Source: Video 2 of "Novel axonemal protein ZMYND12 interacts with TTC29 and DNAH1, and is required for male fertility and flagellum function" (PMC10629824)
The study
The authors sequenced exomes of infertile men with abnormal sperm flagella and found variants in the gene ZMYND12. To examine what this gene does, they turned to the flagellated protozoan Trypanosoma brucei, whose ortholog is called TbTAX-1, and reduced its expression by tetracycline-inducible RNA interference.

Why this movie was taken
It is the knock-down half of a pair; Video 1 shows wild-type cells. Live procyclic-form T. brucei carrying the induced TbTAX-1 RNAi construct were washed in PBS and filmed by phase-contrast microscopy (×40 lens). There is one panel, in greyscale, with no fluorescent marker; the label in the frame reads "RNAi TbTAX-1". Scale bar 20 µm. The caption says 7 days after induction, whereas the methods describe filming at 72 h, so the induction time is not certain. The methods mention 28-s recordings and "speed x8", with cell positions plotted every 0.28 s for tracking; no clock is printed, and the real time between frames of this file is not known.

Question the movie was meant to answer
How do live trypanosomes move when TbTAX-1 is knocked down, compared with wild-type cells?

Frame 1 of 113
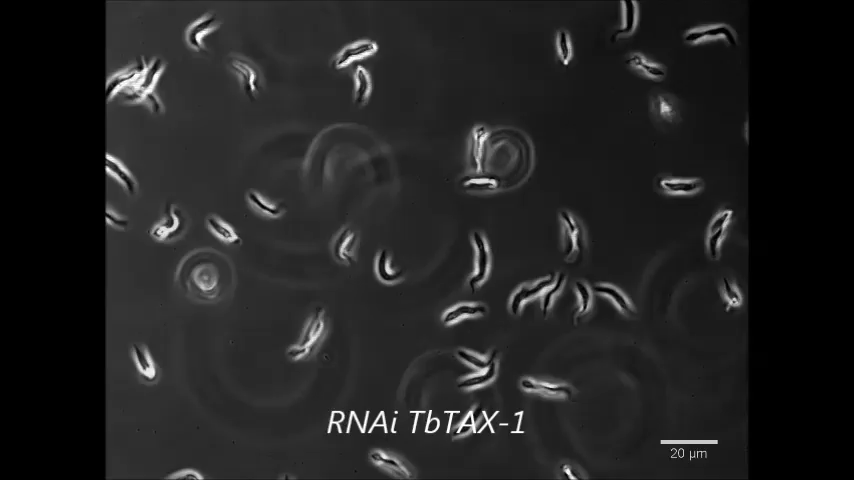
These are procyclic *Trypanosoma brucei*, the insect-stage form, each driven by a single flagellum. The flagellum leaves its pocket near the rear of the cell and runs along the body, attached to it, to a free tip at the front. Dynein arms slide the doublet microtubules of its 9+2 axoneme, and a paraflagellar rod runs alongside. In normal cells, bends travel mainly from tip to base, so the beat twists the body and the cell swims with the flagellar tip leading; base-to-tip beats reorient it. RNAi has been induced here against TbTAX-1, which has been assigned to the axoneme, so the test is whether the flagellum can still produce beats that carry the cell anywhere.

At this moment the cells keep a slender, trypanosome-like shape, roughly 15 µm long and straight or gently curved, so knock-down has not grossly collapsed the body plan. Most lie separately, but some touch, and one tangled group holds several cells. These may be chance contacts or daughters slow to separate, since flagellar motility helps complete division in trypanosomes. Ringed, blurred cells are probably suspended away from the focal plane. A still frame cannot show beating; the curved bodies could be bends in progress or resting shapes.

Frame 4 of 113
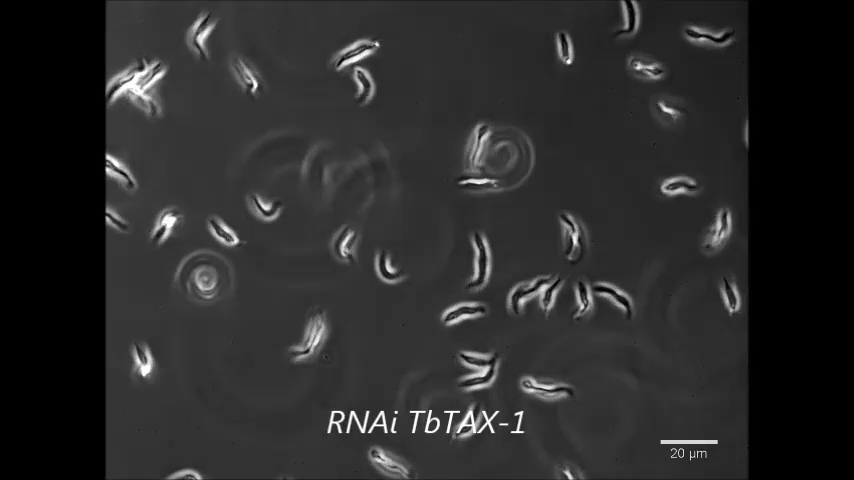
The knocked-down flagella are still generating force: several cells bend strongly within three frames, yet their centres barely move. One cell deepens from a shallow curve into a U, another changes from arched to sagging in the middle, and a third goes from straight to arched. Thermal motion would hardly bend a body stiffened by its subpellicular microtubule corset this much, and flow would move neighbours together, so dynein-driven sliding probably persists in these axonemes. A few cells also blur or change outline, as if rolling or tilting through focus.

Other cells, including the tightly curved one near the centre, nearly hold their shape, so some of the curves in the first frame were sustained postures and others bends in progress. Activity therefore varies between cells, perhaps through uneven knock-down. The likely fault is in turning bends into a regular travelling wave, but so short an interval cannot establish wave direction or exclude slow swimming or adhesion to the glass.

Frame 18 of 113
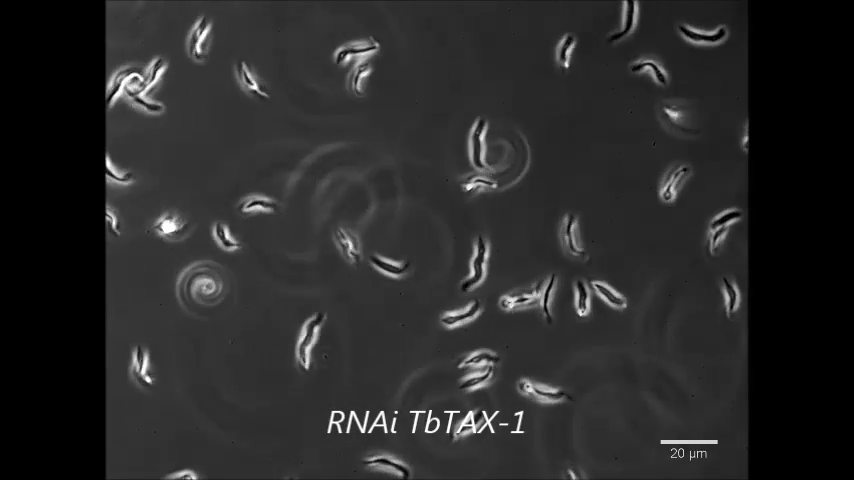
The knocked-down flagella keep bending their cells, and even reverse the bends, but nearly every cell stays within about a body length of where it was. The U-shaped cell left of centre opens, flattens and then arches the other way. The tightly curved cell near the centre holds its bend at first and then straightens, so the earlier suggestion of a sustained posture was wrong: its bend was slow or paused. Another cell swings from roughly horizontal to steeply tilted without leaving its spot, and one on the left tips toward end-on. Such turning argues against adhesion along the whole body, though tethering at one end remains possible.

Bending without net progress suggests that dyneins still slide doublets but successive bends cancel out. In *Chlamydomonas*, inner dynein arms shape the waveform, so loss of TbTAX-1 may disturb their control; these frames cannot test that. The tangled group shifts shape but stays joined.

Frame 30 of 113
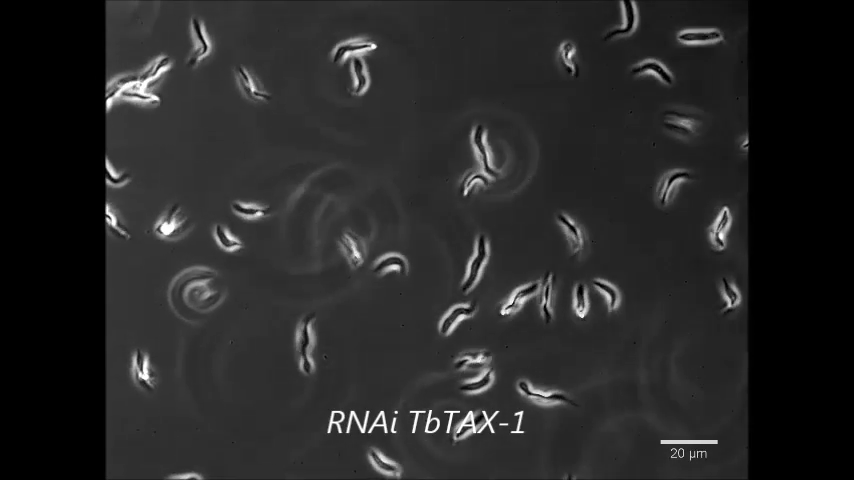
The knocked-down flagella still switch their bending direction, but the switch is intermittent and carries none of the sharply focused cells away. The cell near the centre that began tightly curved flattens from a sag, arches the opposite way by mid-interval, then holds that arch to the end. The cell at the upper right instead straightens from its U and stays nearly straight. A normal beat needs dynein activity to alternate between opposite sides of the axoneme while each bend travels along it; here the alternation probably stalls, although oscillations faster than the frame spacing could be missed.

Some cells show more than one bend. The lower-left cell goes from sinuous to sharply kinked and back to sinuous without advancing, so local bends can form but do not yield sustained propulsion. A cell on the right foreshortens and then reappears as an arch, indicating tilting or rolling. A defocused cell at the upper right shifts by about 5 µm, by weak swimming or drift. The tangled cells at the upper left close their central loop but remain joined, which suggests entanglement or attachment without deciding whether division is incomplete.

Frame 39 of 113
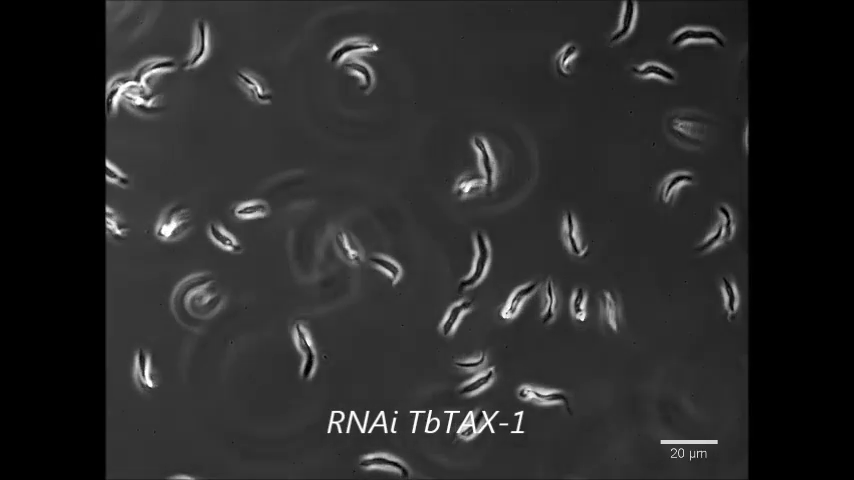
The paused flagella resume bending, so the stalls noted earlier are temporary, yet most cells still gain almost nothing. The cell near the centre keeps its arch for several more frames, then opens as the curvature concentrates near one end. That could be a bend travelling along the axoneme, but its direction is unknown because the flagellar tip cannot be identified with certainty.

The exception is the last cell of the central row, which pulls away from its neighbour by about 7 µm, turning and blurring as it goes. It has probably come free of the glass or of its neighbour, and either weak swimming or drift could carry it.

The cell at the bottom goes from sagging to arched through a nearly straight shape. At this scale viscosity dominates, so a stroke that simply retraces itself gives no net propulsion, whatever its force. Another cell, on the left, reverses through a sinuous shape, then foreshortens and re-emerges arched. Its bending is therefore not purely back-and-forth and probably includes rolling or tilting, but it too stays in place. Knock-down thus seems to spare bend formation more than sustained wave propagation. The tangled cells at the upper left shift their arms but remain joined.

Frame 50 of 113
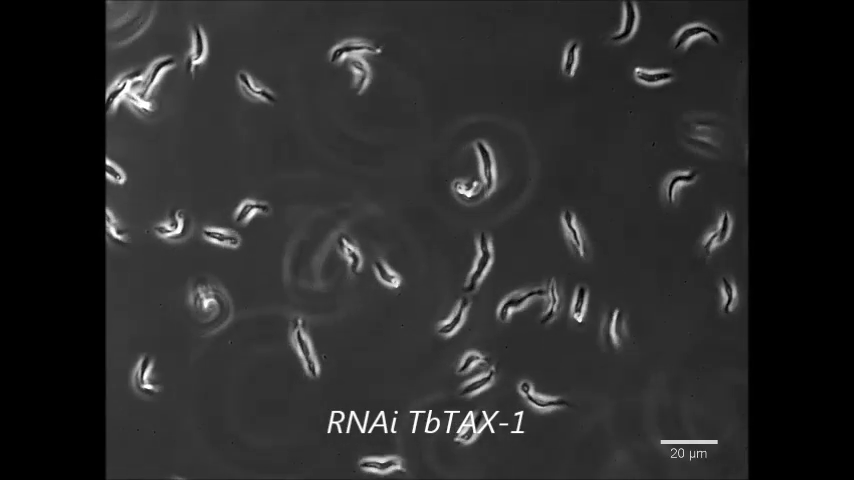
The knocked-down flagella complete further rounds of bending, but these still bring most cells almost no progress. The cell at the bottom swings back from arched to sagging, then flattens, and one near the upper right goes from arched through sinuous to sagging. Both stay in place, so opposing sides of the axoneme probably still take turns, but slowly or irregularly.

The cell leaving the right end of the central row reverses its curve, foreshortens and emerges bowed the original way, shifting another 5 µm or so. Its neighbours do not move with it. The defocused cell at the upper right shifts about as far, but in a different direction, so weak propulsion or local drift is likelier than one uniform flow.

Bending is also uneven along the body. A cell just below centre hooks at its upper end while the rest stays fairly straight, then curves lower down; this could be one bend travelling or two independent bends. On the left, a cell turns by roughly 40° with little displacement, so bending can reorient a cell without carrying it forward. The tangled and touching cells flex but do not separate.

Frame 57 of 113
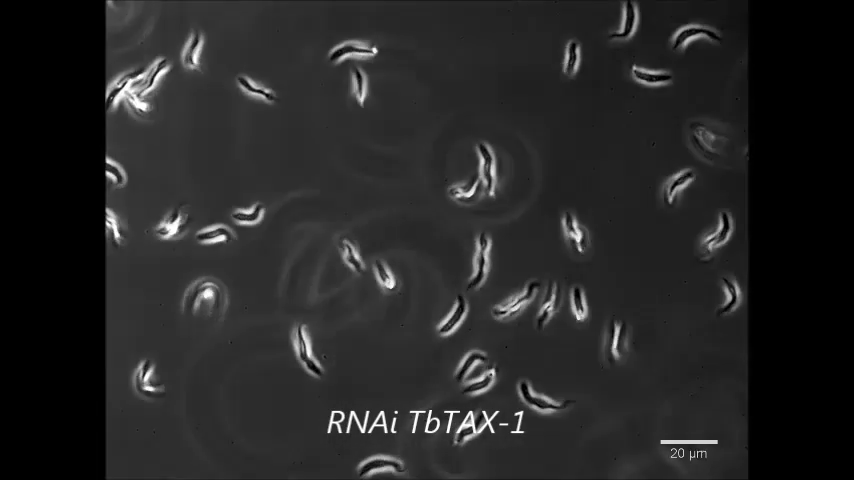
The knocked-down flagella go on reversing their bends, each on its own schedule. Of two neighbours left of centre, one passes from arched through nearly straight to sagging while the other goes from fairly straight to arched, and both stay in place. Such opposite changes side by side rule out shared flow as the cause of bending and fit independent dynein activity in each axoneme. The cell at the bottom arches again, whereas one at the upper left barely alters its double curve, so activity still differs between cells.

The defocused cell at the left changes shape without travelling, but the one at the upper right creeps on by about 3 µm and is now nearly 20 µm from its starting place. Poor progress is therefore clearest in cells at or near the glass, where adhesion could contribute.

Near the top, a vertical cell draws about 3 µm away from the arched cell above it, opening a gap. In the central row a gap also appears to open between a long cell and its neighbour, suggesting chance contact rather than unfinished division. The cell that left that row shifts another 5 µm, by weak propulsion or drift.

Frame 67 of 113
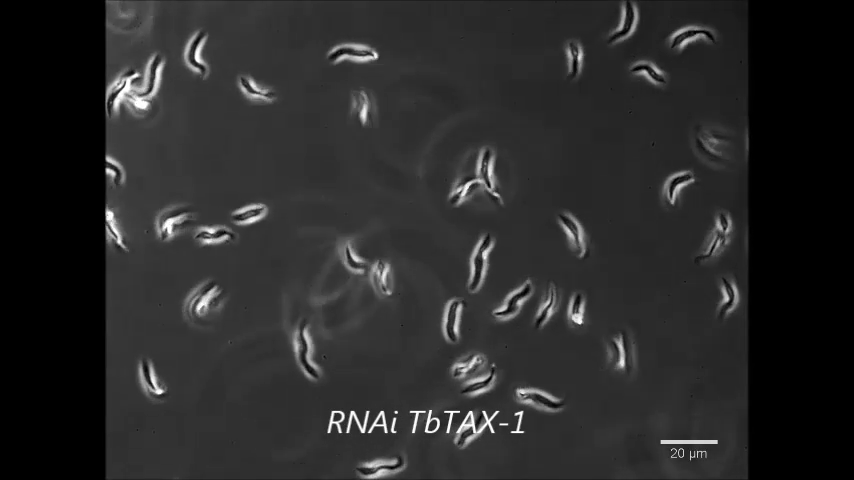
The knocked-down flagella still switch bend direction, and some do so progressively along the body rather than all at once. The cell below the arched one at the upper right deepens its sag, becomes sinuous, then arches; the bottom cell also passes from arched to sinuous. Opposite bends coexisting along one axoneme suggest that dynein switching is staggered along its length, so some bend propagation probably survives. What may be missing is regular repetition of such waves in one direction.

A few cells do make modest headway: the vertical cell beneath the arched cell near the top moves about 6 µm away from it, fairly steadily, while its neighbour stays put, and the cell that left the central row moves about 4 µm in roughly the same direction. Both blur as they go, so weak swimming, tilting or local drift could all contribute. Elsewhere, movement mainly reorients cells: the defocused cell at the left tips from nearly end-on to lengthwise without travelling. Near the centre, two cells that showed a clear gap early in the movie now overlap at their ends and form a three-armed figure, so this contact was probably acquired.

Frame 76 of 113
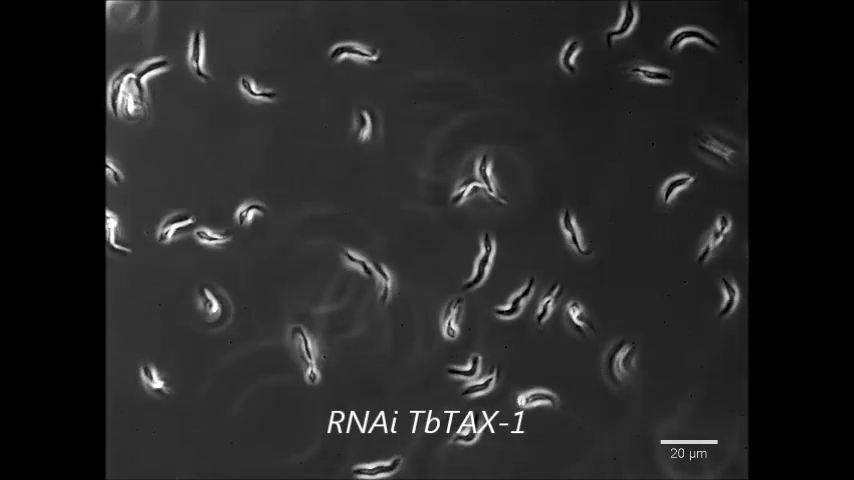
The knocked-down axonemes can still start a bend near one end and extend it along the body, but the bend seldom becomes propulsion. In the left-hand row, the last cell begins nearly straight, hooks first at its far end, then becomes a deep arch, without leaving its place. Dynein activity is probably spreading along the doublets here, though the flagellar tip cannot be identified, so tip-to-base direction remains unproven.

The vertical cell that was making headway moves about another 5 µm the same way while the cell above it stays put. It flips its curvature from side to side as it goes, so it is beating, but the cell that left the central row also creeps on in roughly that direction, and drift could carry both.

Other bends stay local: the sinuous cell left of centre straightens but holds a small knob at its lower end, either a tight curl or an end tilted out of focus. Near the centre, the cell that arched early on and its neighbour, separate until now, flex toward each other until their ends meet, so cells here can come into contact without being unseparated daughters. The central pair stays in contact.

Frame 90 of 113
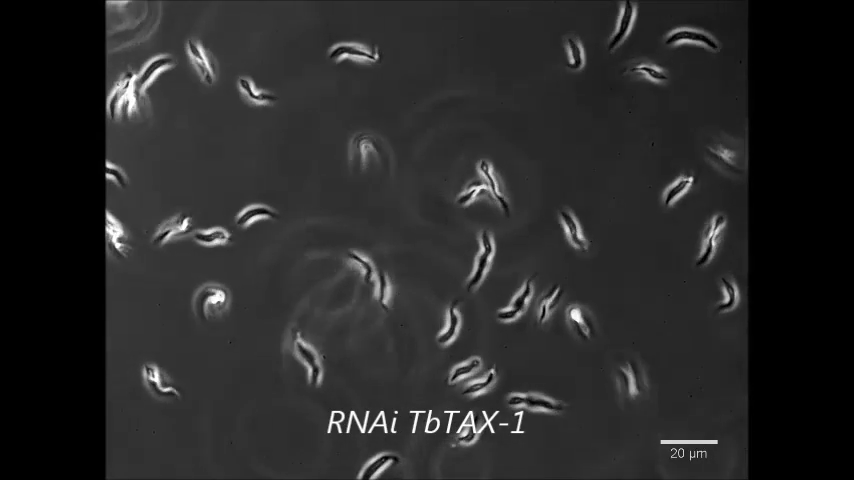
Some knocked-down axonemes let a bend go and then remake it on the same side. The small kinked cell at the upper left straightens by mid-interval, holds nearly straight, then kinks again in the same direction and place. Dynein activity on one side is probably switching off and on without a full counter-bend, though a brief reversal could fall between frames. Such a retraced stroke yields no propulsion. The last cell of the left-hand row likewise opens from a deep to a shallow arch on the spot, while the arched cell near the top, with its curled end, hardly changes.

The knob on the sinuous cell left of centre vanishes as the cell resumes flexing, so it was a temporary curl or tilt.

The vertical cell travels roughly 7 µm further, blurring again. The cell that left the central row, now defocused at the lower right, shifts about 8 µm in nearly the same direction, so local drift off the glass is a strong alternative to weak swimming, although the defocused cell at the left stays put.

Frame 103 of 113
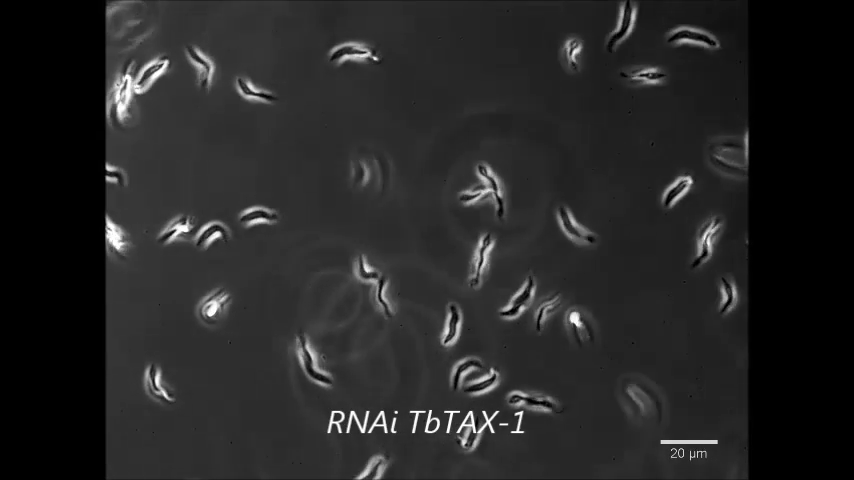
The knocked-down axonemes can still complete a bend reversal, but the cells do not swim. The middle cell of the left-hand row passes from sagging through sinuous and nearly straight to a deepening arch in place, while its neighbour keeps a shallow arch throughout. Dynein activity in the first has probably passed to the opposite side of the axoneme, with the switch staggered along its length. The kinked cell at the upper left deepens and relaxes its bend on the same side, again retracing its stroke.

The travelling vertical cell moves another 6–7 µm and the defocused lower-right cell about 8 µm, in roughly the same direction and both increasingly blurred. This further favours drift above the glass over swimming, although other defocused cells hardly move, so some may be tethered or in stiller fluid.

The two cells near the centre that met end to end bend independently, as two axonemes would, while remaining in contact. At the upper left, one cell withdraws its inner end from the tangle and comes to lie against it rather than through it, which fits entanglement better than unfinished division. The central pair stays in contact.

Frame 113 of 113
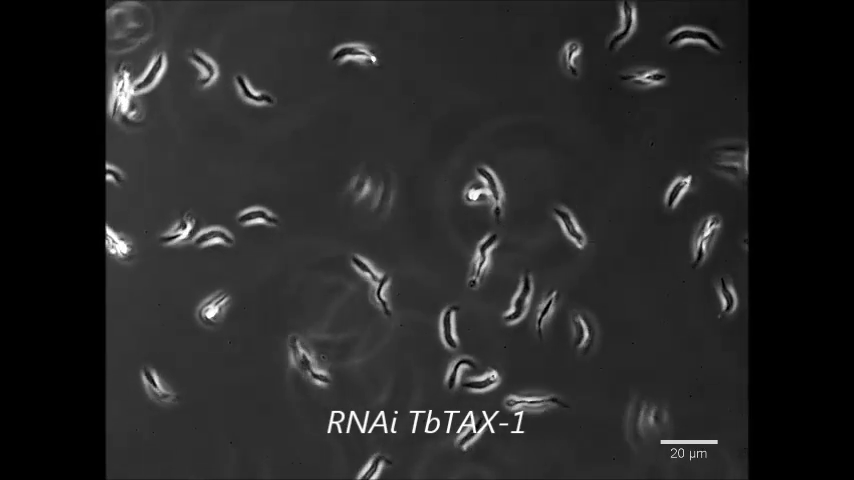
The knocked-down flagella keep bending to the end of the movie, yet most cells finish almost where they began. The slender cell just below centre hooks at its upper end, and the new curvature then takes over the whole body, reversing its bow. It holds that bow afterwards, so a bend probably spread along the axoneme without being followed by a sustained wave train. Earlier bends of this cell also began at that end, so its starting point seems fixed, although whether it is the flagellar tip is not shown.

The kinked cell at the upper left kinks, partly relaxes and kinks again on the same side within ten frames, faster than I implied, so some of its apparent pauses may be missed strokes.

Of the two cells that met end to end near the centre, the upper straightens while the lower stays curved, so they still beat independently. One cell of the central pair tips toward end-on without separating.

The two blurred travellers shift another 6–8 µm in the same direction, again favouring drift. Overall, knock-down probably spares force generation but disrupts coordinated, repeated wave propagation; wave direction and comparison with wild type remain untested here.

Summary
A trypanosome swims when dynein-driven sliding within its single attached flagellum produces regular travelling bends that propel the body. Here TbTAX-1-depleted cells keep their slender shape and bend throughout, but most gain little ground: a typical tracked cell shifts only about 1 µm in ten frames. The cell near the centre changes from U-shaped (frame 1) to oppositely arched (frame 30); others reverse through sinuous shapes (frames 57–67), so sliding and some bend propagation probably survive. Cells turn, roll and kink repeatedly in place to frame 113.

Three cells do travel, by about 30–45 µm overall: the vertical cell below the top arched cell, the one leaving the right end of the central row, and the defocused upper-right cell. The first two move in nearly the same direction and blur as they go, and most focused cells creep slightly that way too, so drift above the glass is likely, with weak swimming possible. The third takes a different course. Times are frame numbers only. If the 113 frames span the 28-s recording, they are about 0.25 s apart, and normal beats of about ten per second [PMC9536576] would fall between them. The large bends shown usually develop smoothly over several frames and so are slow, but quick or small strokes could be missed.

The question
Live knocked-down cells bend, reverse and reorient, but most show almost no sustained forward swimming. Frames 1, 30, 57, 76 and 113 show this best: bodies change shape while most positions barely change. In Video 1, wild-type cells move much more: about 5–6 µm per ten frames for a typical tracked cell if both files share one frame interval, and twenty frames later only about half of the area occupied by cells is still occupied, against about 94% here. The flagella are therefore not paralysed; coordinated, repeated wave propagation is probably what fails. Knocking down another inner-arm dynein component, TbIC138, likewise gave slow twitching and irregular motility [PMC4640498]. Beat frequency and wave direction cannot be read here. Adhesion remains a contributing explanation: the clearest travellers are, or become, out of focus, whereas most sharply focused cells stay put, and weak swimmers may settle on the glass more often. Knock-down level is not shown either.

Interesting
1. Cells off the focal plane travel furthest (frames 30–113). Glass contact may restrain the others, or flow may carry free cells. I am fairly confident of the displacement, not its cause. Non-adhesive chambers, tracer beads and three-dimensional tracking would separate these.

2. Touching cells are not necessarily unseparated daughters. Two cells near the centre were separate through frame 57 and met by frame 76, and the central pair that later forms three arms showed a gap at frame 14. The upper-left tangle is joined from the first frame, but one cell's inner end seems to come out of it by about frame 97. Clusters with entangled flagella that agitation can break up are known after TbIC138 knock-down, where failing late cytokinesis was also suggested [PMC4640498]. Confidence is moderate for acquired contact and low for the original tangle. DNA staining, flagellar labelling and long-term lineage imaging would help.

3. Some cells repeatedly bend in the same way. The upper-left cell late on and the top arched cell in frames 57–113 keep to one side, and the slender cell below centre starts new bends at the same end (frames 16, 29, 45, 105). Dynein switching may be biased and bends may still start at a fixed end, possibly the flagellar tip; intrinsic curvature, tethering or sparse sampling may mislead. Confidence is low to moderate. High-speed imaging with a flagellar-tip marker, plus electron tomography of dynein arms, could test this.

